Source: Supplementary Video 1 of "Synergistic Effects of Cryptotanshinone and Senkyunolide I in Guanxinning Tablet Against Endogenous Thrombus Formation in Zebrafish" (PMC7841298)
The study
The authors use phenylhydrazine (PHZ) to induce thrombosis in living zebrafish embryos, and test how a two-herb Chinese medicine tablet, its herbs and single compounds affect it. Blood cells are filmed by fluorescence.

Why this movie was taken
It is the untreated reference (no PHZ, no drug) for the other movies. The embryo is Tg(LCR:eGFP), in which erythrocytes carry green fluorescent protein. Embryos were raised in PTU to limit pigment and anaesthetised with tricaine for imaging on an inverted microscope. Single panel, one whole embryo. The file has 50 frames; the methods give a recording speed of 50 frames per second, but no clock or scale bar is printed. The exact age is not stated for this movie; the treatment schedule suggests about 4 days after fertilization.

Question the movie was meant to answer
Where are the labelled erythrocytes in an untreated embryo, and how, if at all, do they move during the recording?

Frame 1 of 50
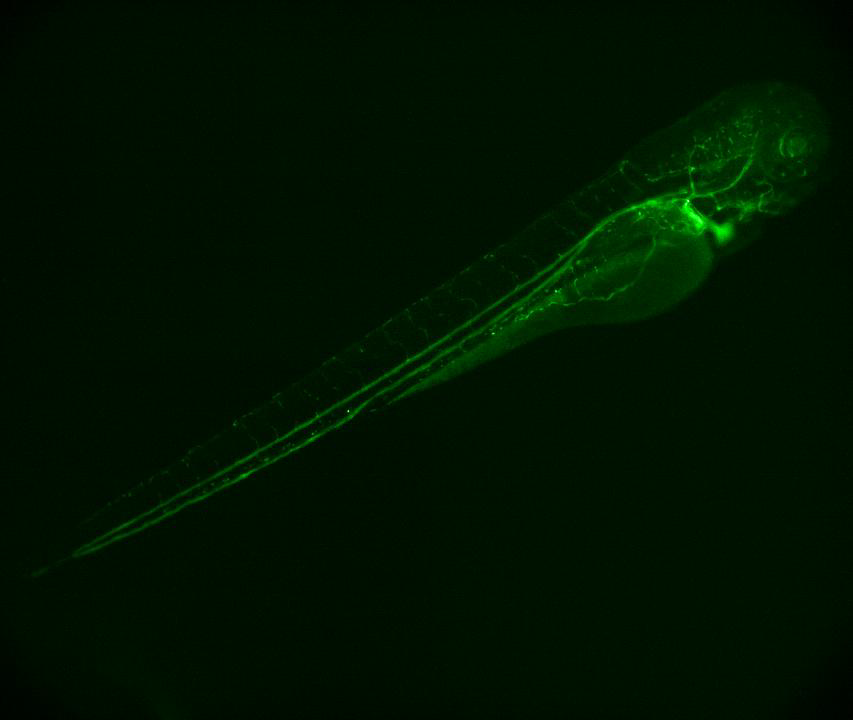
The circulating erythrocytes of a zebrafish, probably about 4 days old, are being filmed. Their eGFP is driven by globin-locus control elements, so the signal marks red cells and not vessel walls, and a vessel appears only where red cells fill it. In fish this age, the atrium takes in venous blood and the ventricle pumps it through the gill-arch arteries to the head and the dorsal aorta; blood returns through the cardinal veins. PHZ, used in the companion movies, oxidatively damages red cells and promotes thrombosis, which would change where they collect and how they move. This untreated embryo sets the baseline.

Red cells are now distributed through the whole circuit. They are densest in the heart, beneath the head, and in the adjoining venous inflow at the front of the yolk, probably the common cardinal vein. Two continuous tracks along the trunk and tail mark the dorsal aorta and the cardinal vein below it. Sparse dots trace the narrow intersegmental and brain vessels, where cells probably pass nearly singly, and a thin loop over the yolk fits the subintestinal vessels. The diffuse yolk glow is probably autofluorescence. No large tail accumulation or emptied heart is evident, but one frame cannot show flow.

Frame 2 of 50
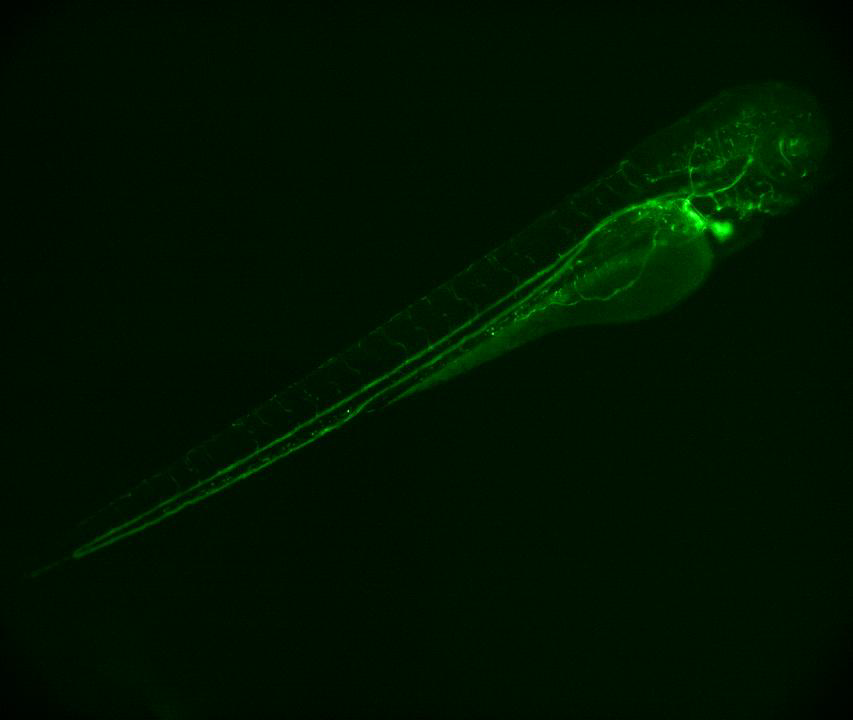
The red cells are moving, and the heart is changing shape as it handles them. In the previous frame, the cell-filled heart chamber was drawn out toward the venous inflow by a broad neck. Now the neck is thin and dim and the cells form a compact, rounded mass, while the inflow itself stays packed. This fits a different phase of the beat, perhaps a narrowing at the inlet or between chambers, but atrium and ventricle cannot be separated here, so I would not call it systole or diastole.

The aorta and cardinal vein stay filled because incoming cells replace those leaving, but their columns are uneven, and the unevenness travels. In the tail the aortic pattern has shifted toward the tail tip and the pattern in the vein below it toward the heart, each by about 2% of body length, as expected of outflow and return.

In the brain, around the eye and in the intersegmental vessels, the dots and short streaks have rearranged, as expected if red cells are passing through narrow vessels. A few bright spots near the yolk extension have not moved; they may be stationary cells or autofluorescence. Two frames do not give a heart rate.

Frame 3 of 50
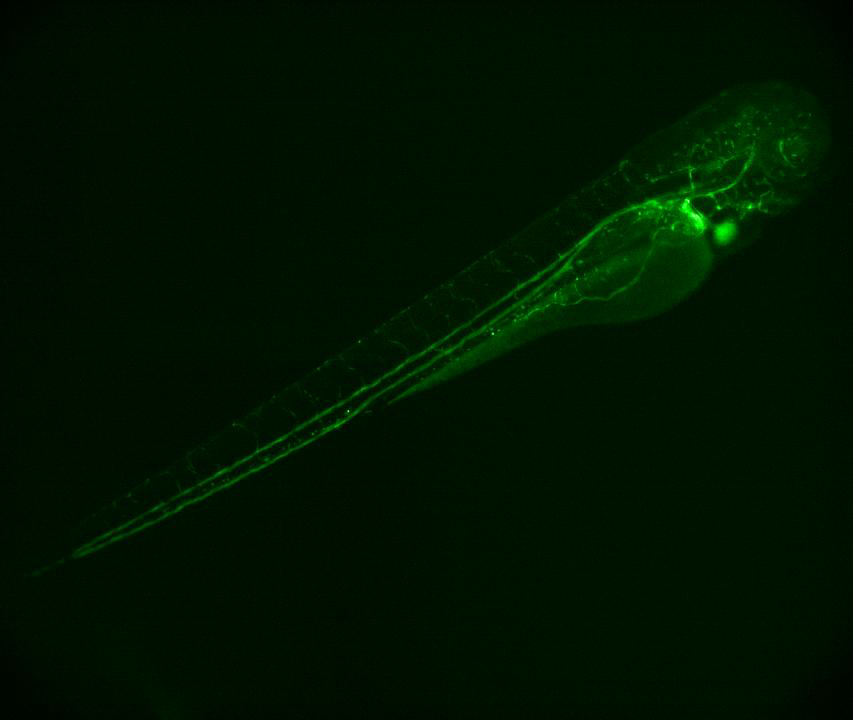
The heart has moved on in its cycle: the bridge of red cells between the inflow and the heart chamber has now gone. Over three frames it went from a broad neck to a thin one to a dark gap, while the cells ahead of it formed a larger, rounder mass. This fits blood passing into a chamber that fills as its inlet narrows or the segment behind it empties. The mass may be a filled ventricle just after atrial contraction, but a filled atrium is not excluded because the walls and valves are unlabelled. The inflow vein stays packed, so red cells are still available to the heart.

In the tail, the aortic column has advanced again toward the tail tip, by about half as much as in the previous interval, while the venous column again moved toward the heart. An uneven advance would suit pulsatile arterial flow, though two steps cannot prove it.

Red cells around the eye and brain have rearranged again, and the cell column in the upright vessel that rises into the hindbrain from above the heart now looks shorter and more broken, as expected of passing cells. The bright spots by the yolk extension remain in place, favouring stationary cells or autofluorescence. No blockage is visible.

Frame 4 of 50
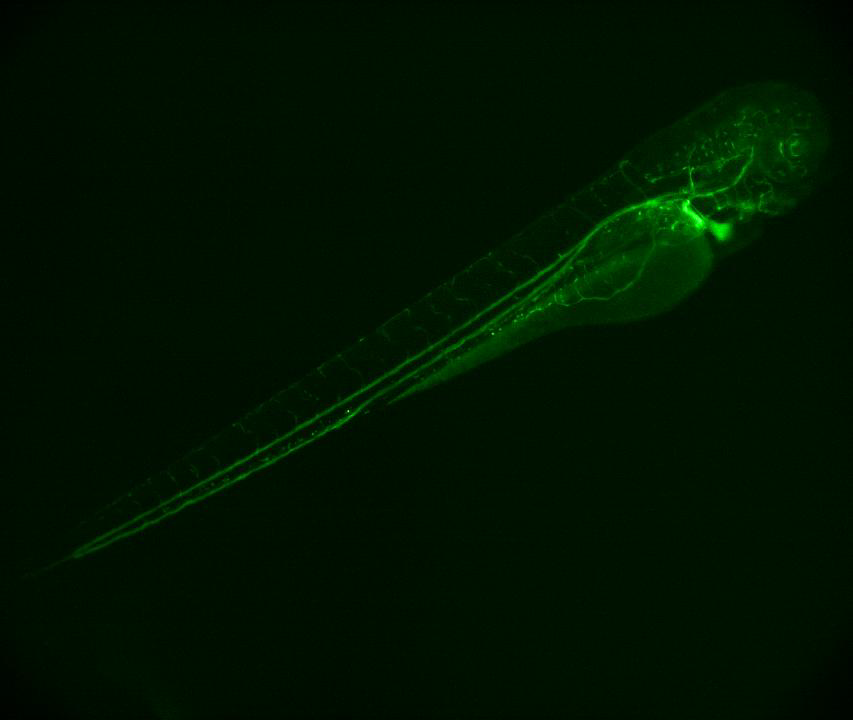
The heart has reopened its red-cell connection to the venous inflow, so the gap in frame 3 was a passing phase of the beat and not a lasting block. The rounded mass is now a funnel tapering back toward the still-packed vein. This fits a chamber refilling as its inlet opens, though cells reappearing in the adjoining chamber would look similar, and the direction of flow is not resolved.

Going from broad neck to gap and back within four frames is too fast for 50 frames per second: 60 ms per beat would far exceed the roughly 2 to 3 beats per second usual in zebrafish embryos. The real frame interval is probably longer, so my earlier step-by-step filling sequence may join phases of different beats.

Red cells now trace different segments of the eye, jaw and brain vessels, consistent with continuing perfusion, while the bright spots near the yolk extension stay put.

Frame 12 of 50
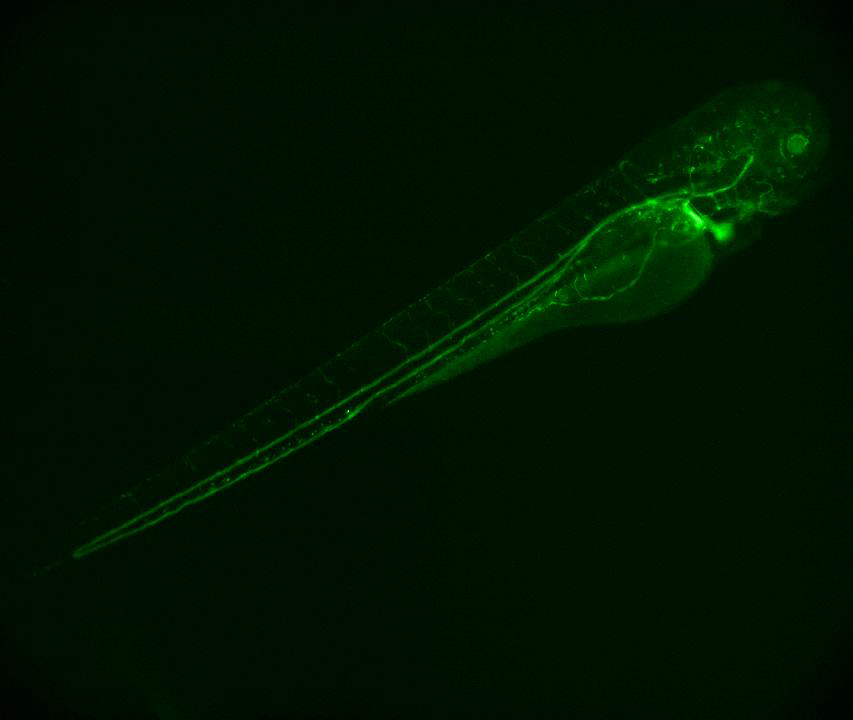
The heart is still beating and the red-cell distribution is essentially unchanged: the chamber goes from funnel to isolated round mass and back to funnel about every 2.7 frames, so some three beats have passed since frame 4. The tail aorta keeps carrying its cells mainly toward the tail tip and the vein below it toward the heart, with no sign that cells are backing up or the chamber is emptying.

The eye has changed most. Scattered arcs and dots have given way to a signal covering a round disc, present for the last three frames. In larvae from about 2.5 days, hyaloid vessels lie tightly on the lens and form a basket around it (PMC2169232), so more red cells have probably entered that network, seen through the lens. The arc beside the lens and other parts of the eye have not shifted, so an eye rotation is unlikely; a lens contribution is not excluded.

Meanwhile the upright hindbrain vessel carries a fainter, thinner column, so cell supply probably varies from one small branch to another. Of the spots that had stayed put, one above the yolk extension has lost about half its brightness, while the one near the vent has neither moved nor faded.

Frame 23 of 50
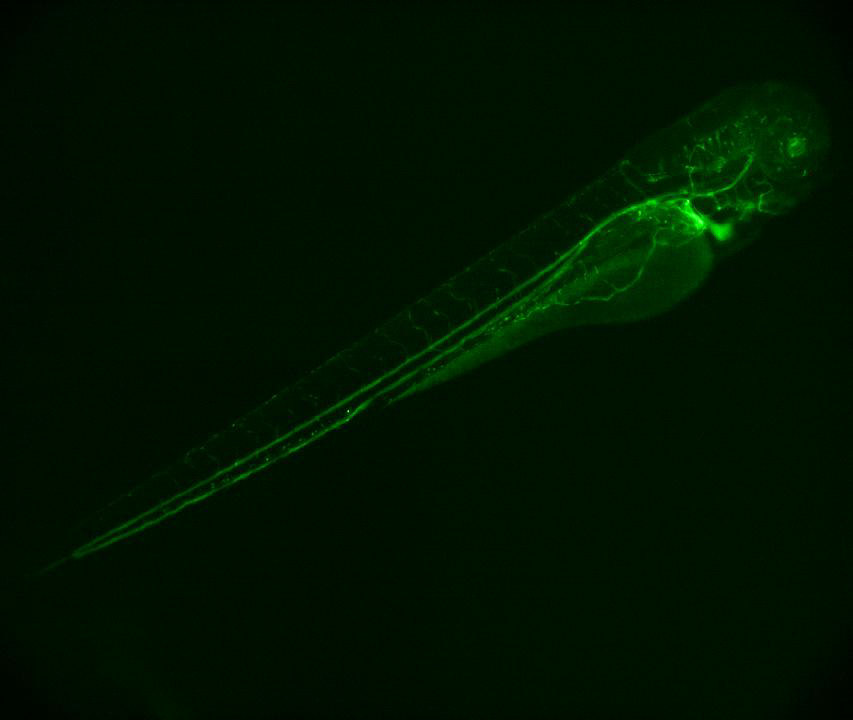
The untreated circulation is holding steady: about four beats later, red cells still fill the same circuit and the heart still handles them in the same way. Its cell mass rounds up and separates from the inflow one frame ago, then is a funnel again now. The packed vein shows no progressive backing up, and the tail columns keep moving, the aorta's toward the tail tip and the vein's toward the heart.

Small vessels keep changing their cell content. Red cells now outline a row of short parallel hindbrain vessels, probably central arteries, and fill slightly more of the nearby upright branch. The subintestinal loop also stays filled.

In the eye, the disc brightened to about frame 18, reaching nearly three times its level before the disc appeared, then dimmed within a few frames and now shows short streaks. I would now read the earlier increase as a temporary collection, not lasting filling. Steady lens autofluorescence alone does not explain it, and the structures around the lens have stayed in place, which argues against eye rotation. Changing red cells in the hyaloid vessels fit better. The bright spot near the vent remains fixed, with no growing cluster around it.

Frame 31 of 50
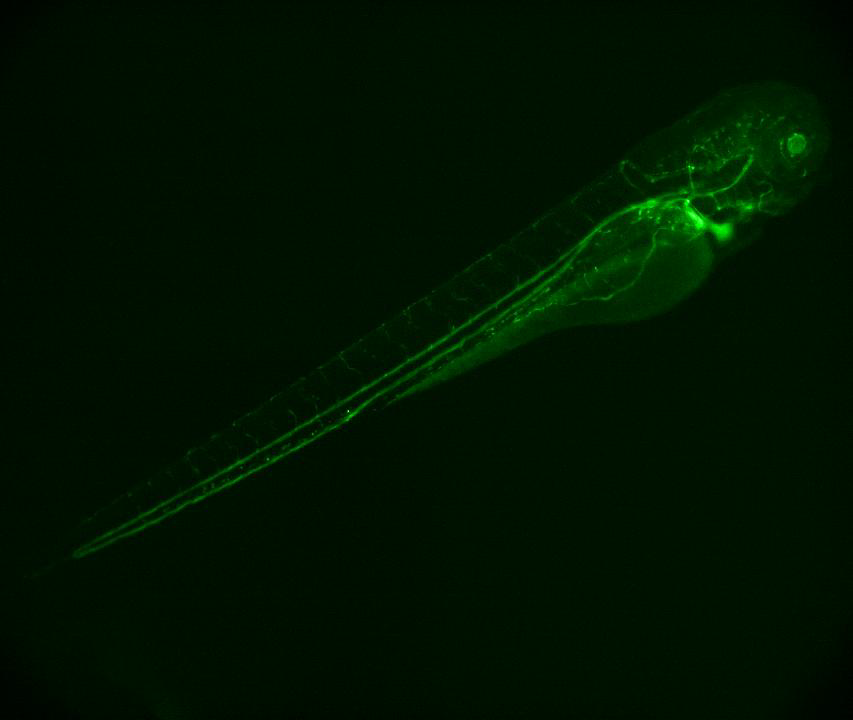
The untreated circulation is still steady: the heart's red-cell mass rounds up and separates from the venous inflow, then reconnects as a funnel, with the inflow filled throughout. The aorta and cardinal vein stay continuous into the tail and their columns keep moving in opposite directions, so the supply and return of red cells show no lasting change.

What varies is traffic in small branches. The hindbrain vessels that held streaks of cells now hold separate dots, while a loop at the head-trunk boundary is traced more clearly. Thin vessels holding few cells would vary like this without any clotting.

In the eye, the disc breaks up into separate bright spots around frames 27 and 28, then re-forms over the last few frames as a ring and a bright, sharply edged disc, as seen around frame 12. This recurrence supports reversible change. The spots look like individual cells or short vessel segments on the lens, and the rest of the eye keeps its position, so red cells leaving and refilling the hyaloid basket remain the best reading; the clean outline would then be the edge of the lens through which they are seen. The spot near the vent remains fixed and has not grown.

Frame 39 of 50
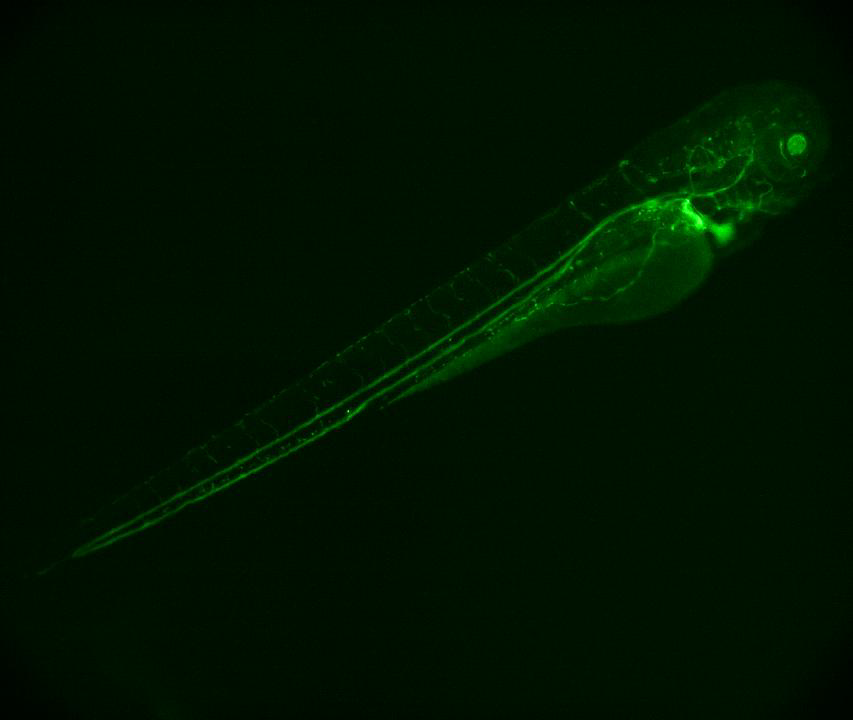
The untreated embryo keeps its red cells in circulation: the heart still alternates between an isolated, rounded cell mass and a funnel joined to the inflow. Its chamber regains a similar fill, the inflow stays packed without extending backward, and the columns in the tail aorta and vein keep moving toward the tail tip and the heart. Nothing suggests that cells are being held back in, or lost from, the main circuit.

The other changes are local. A curved hindbrain vessel carries a fuller column, while the loop at the head-trunk boundary carries less. The upright vessel feeding or draining that region is thinner near its base, and different intersegmental vessels contain streaks. These are probably chance differences in how few cells occupy narrow vessels at each moment.

In the eye, the ring has become an evenly filled disc that has grown brighter over successive beats while nearby dots change. The eye has not turned, so a changed view of the lens does not account for it. Red cells gathering in the hyaloid vessels remain the likelier source, and this second filling has already outlasted the bright part of the first; a lens contribution cannot be excluded. The vent spot remains fixed, with no growing cluster around it.

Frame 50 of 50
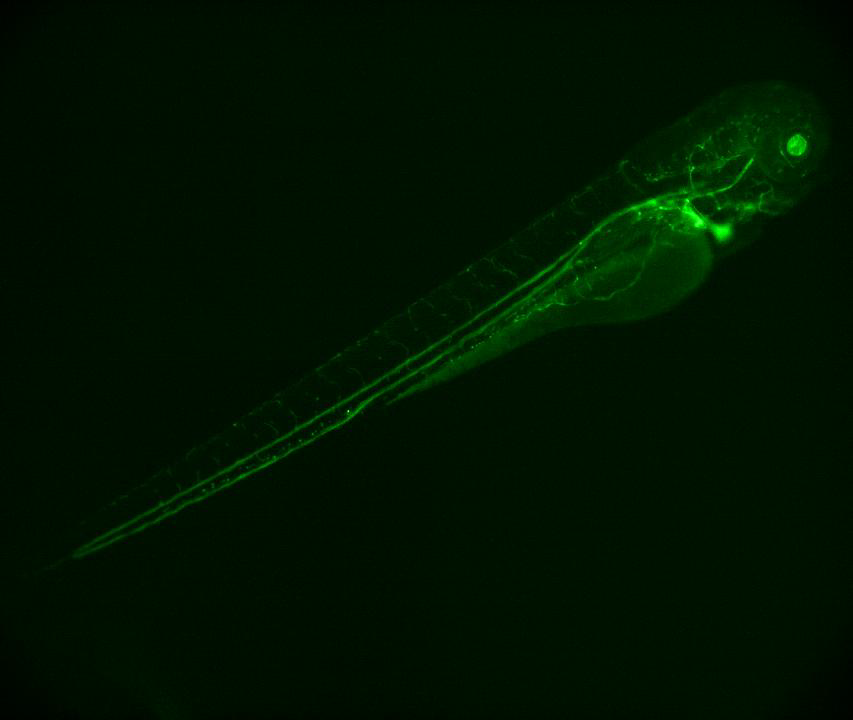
The untreated embryo ends the recording much as it began, with red cells spread through the whole circuit and a heart that keeps handling them. The cell mass rounded up and separated from the inflow one frame ago, and it is now a funnel again. The inflow's signal rises and falls between neighbouring frames but shows no progressive build-up. In the tail, the aorta's uneven column has moved toward the tail tip and the vein's toward the heart right up to the last frame.

The upright hindbrain vessel, thin at several earlier points, now carries a fuller column, while the curved vessel above it has broken into dots. Such reversals fit passing cells better than plugs. The vent spot is still fixed and has not grown.

The eye is the exception. Its disc has brightened further and is now about three times as bright as in its dim phases, with the rest of the eye unmoved. Steady lens signal does not explain a rise of this size, so red cells have probably gathered in the hyaloid vessels and not yet cleared.

For the baseline, this shows moving red cells with arterial outflow and venous return, and no visible lasting accumulation in the heart or tail. Absolute speed and heart rate remain unknown without a reliable clock.

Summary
This heart draws red cells from a venous pool at the front of the yolk and sends them into the arteries; the cardinal vein returns them. The eGFP marks red cells only, so vessels show by their contents. Across frames 1–50 the heart's cell mass alternates between a funnel joined to the inflow (frames 1, 12, 31, 50) and an isolated round mass (frame 3), repeating about every 2.7 frames. The aorta and cardinal vein stay filled because departing cells are replaced, but uneven patches in their columns travel: tailward in the aorta and headward in the vein, both by about 1.3% of body length per frame in the tail. Aortic cells advance about twice as far per frame in one phase of the beat as in another; the vein's advance varies less. Brain, jaw and intersegmental vessels gain and lose dots and streaks, probably because each holds few cells.

The main slower change is in the eye: a disc appears near frame 10, brightens to about frame 18, fades through about frame 27, then returns and persists to frame 50, reaching about three times its dim level.

True times are uncertain. At 50 frames per second the heart would beat about 18 times per second; unanaesthetised embryos reach about 3.3 (PMC7005164). At 2–3 beats per second, the frames would be roughly 0.12–0.18 s apart, if no beats are skipped between frames.

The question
The movie answers most of this. Location is clear: red cells occupy the heart, venous inflow, aorta, cardinal vein, and small vessels of the head, trunk and yolk in every frame shown. Movement is clear in the heart (frames 1–4, 12, 31, 50), in the tail aorta (tailward in 48 of 49 frame steps) and in the tail vein (headward in all 49), and is supported by changing patterns in brain and intersegmental vessels. No lasting accumulation is visible in the heart or tail, unlike the PHZ-treated embryo of the companion movie, whose tail holds bright stationary patches. A collection in the eye is probable. Absolute speed and heart rate are not measurable without a true clock, and one embryo shows no variation between animals.

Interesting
1. The eye disc fills, clears and refills while the rest of the eye stays still, which argues against eye rotation. In the three companion embryos checked (PHZ alone, with aspirin or with GXNT), the lens region is dimmer and steady, so constant lens autofluorescence is a poor explanation. Red cells may slow and pack in the hyaloid vessels around the lens, then clear. Confidence is moderate, since single cells cannot be followed there. Test: confocal imaging with a red vessel reporter, and unlabelled siblings for autofluorescence.

2. The heart's round mass is largest when the neck behind it is dimmest, and aortic cells speed up after the mass starts to shrink. This suggests that the mass is the ventricle and the neck the atrium, emptying in turn. Confidence is low to moderate, because fewer than three frames per beat could misorder the phases. Test: faster imaging with a myocardial reporter.

3. A bright spot near the vent stays fixed and does not grow. It could be a stuck red cell, a phagocyte holding one, or autofluorescence. Another spot, above the yolk extension, held still at first but lost half its brightness by frame 12, so not all fixed spots are alike. The vent spot's fixity is certain, its identity unknown. Test: macrophage and vessel reporters, with unlabelled siblings.

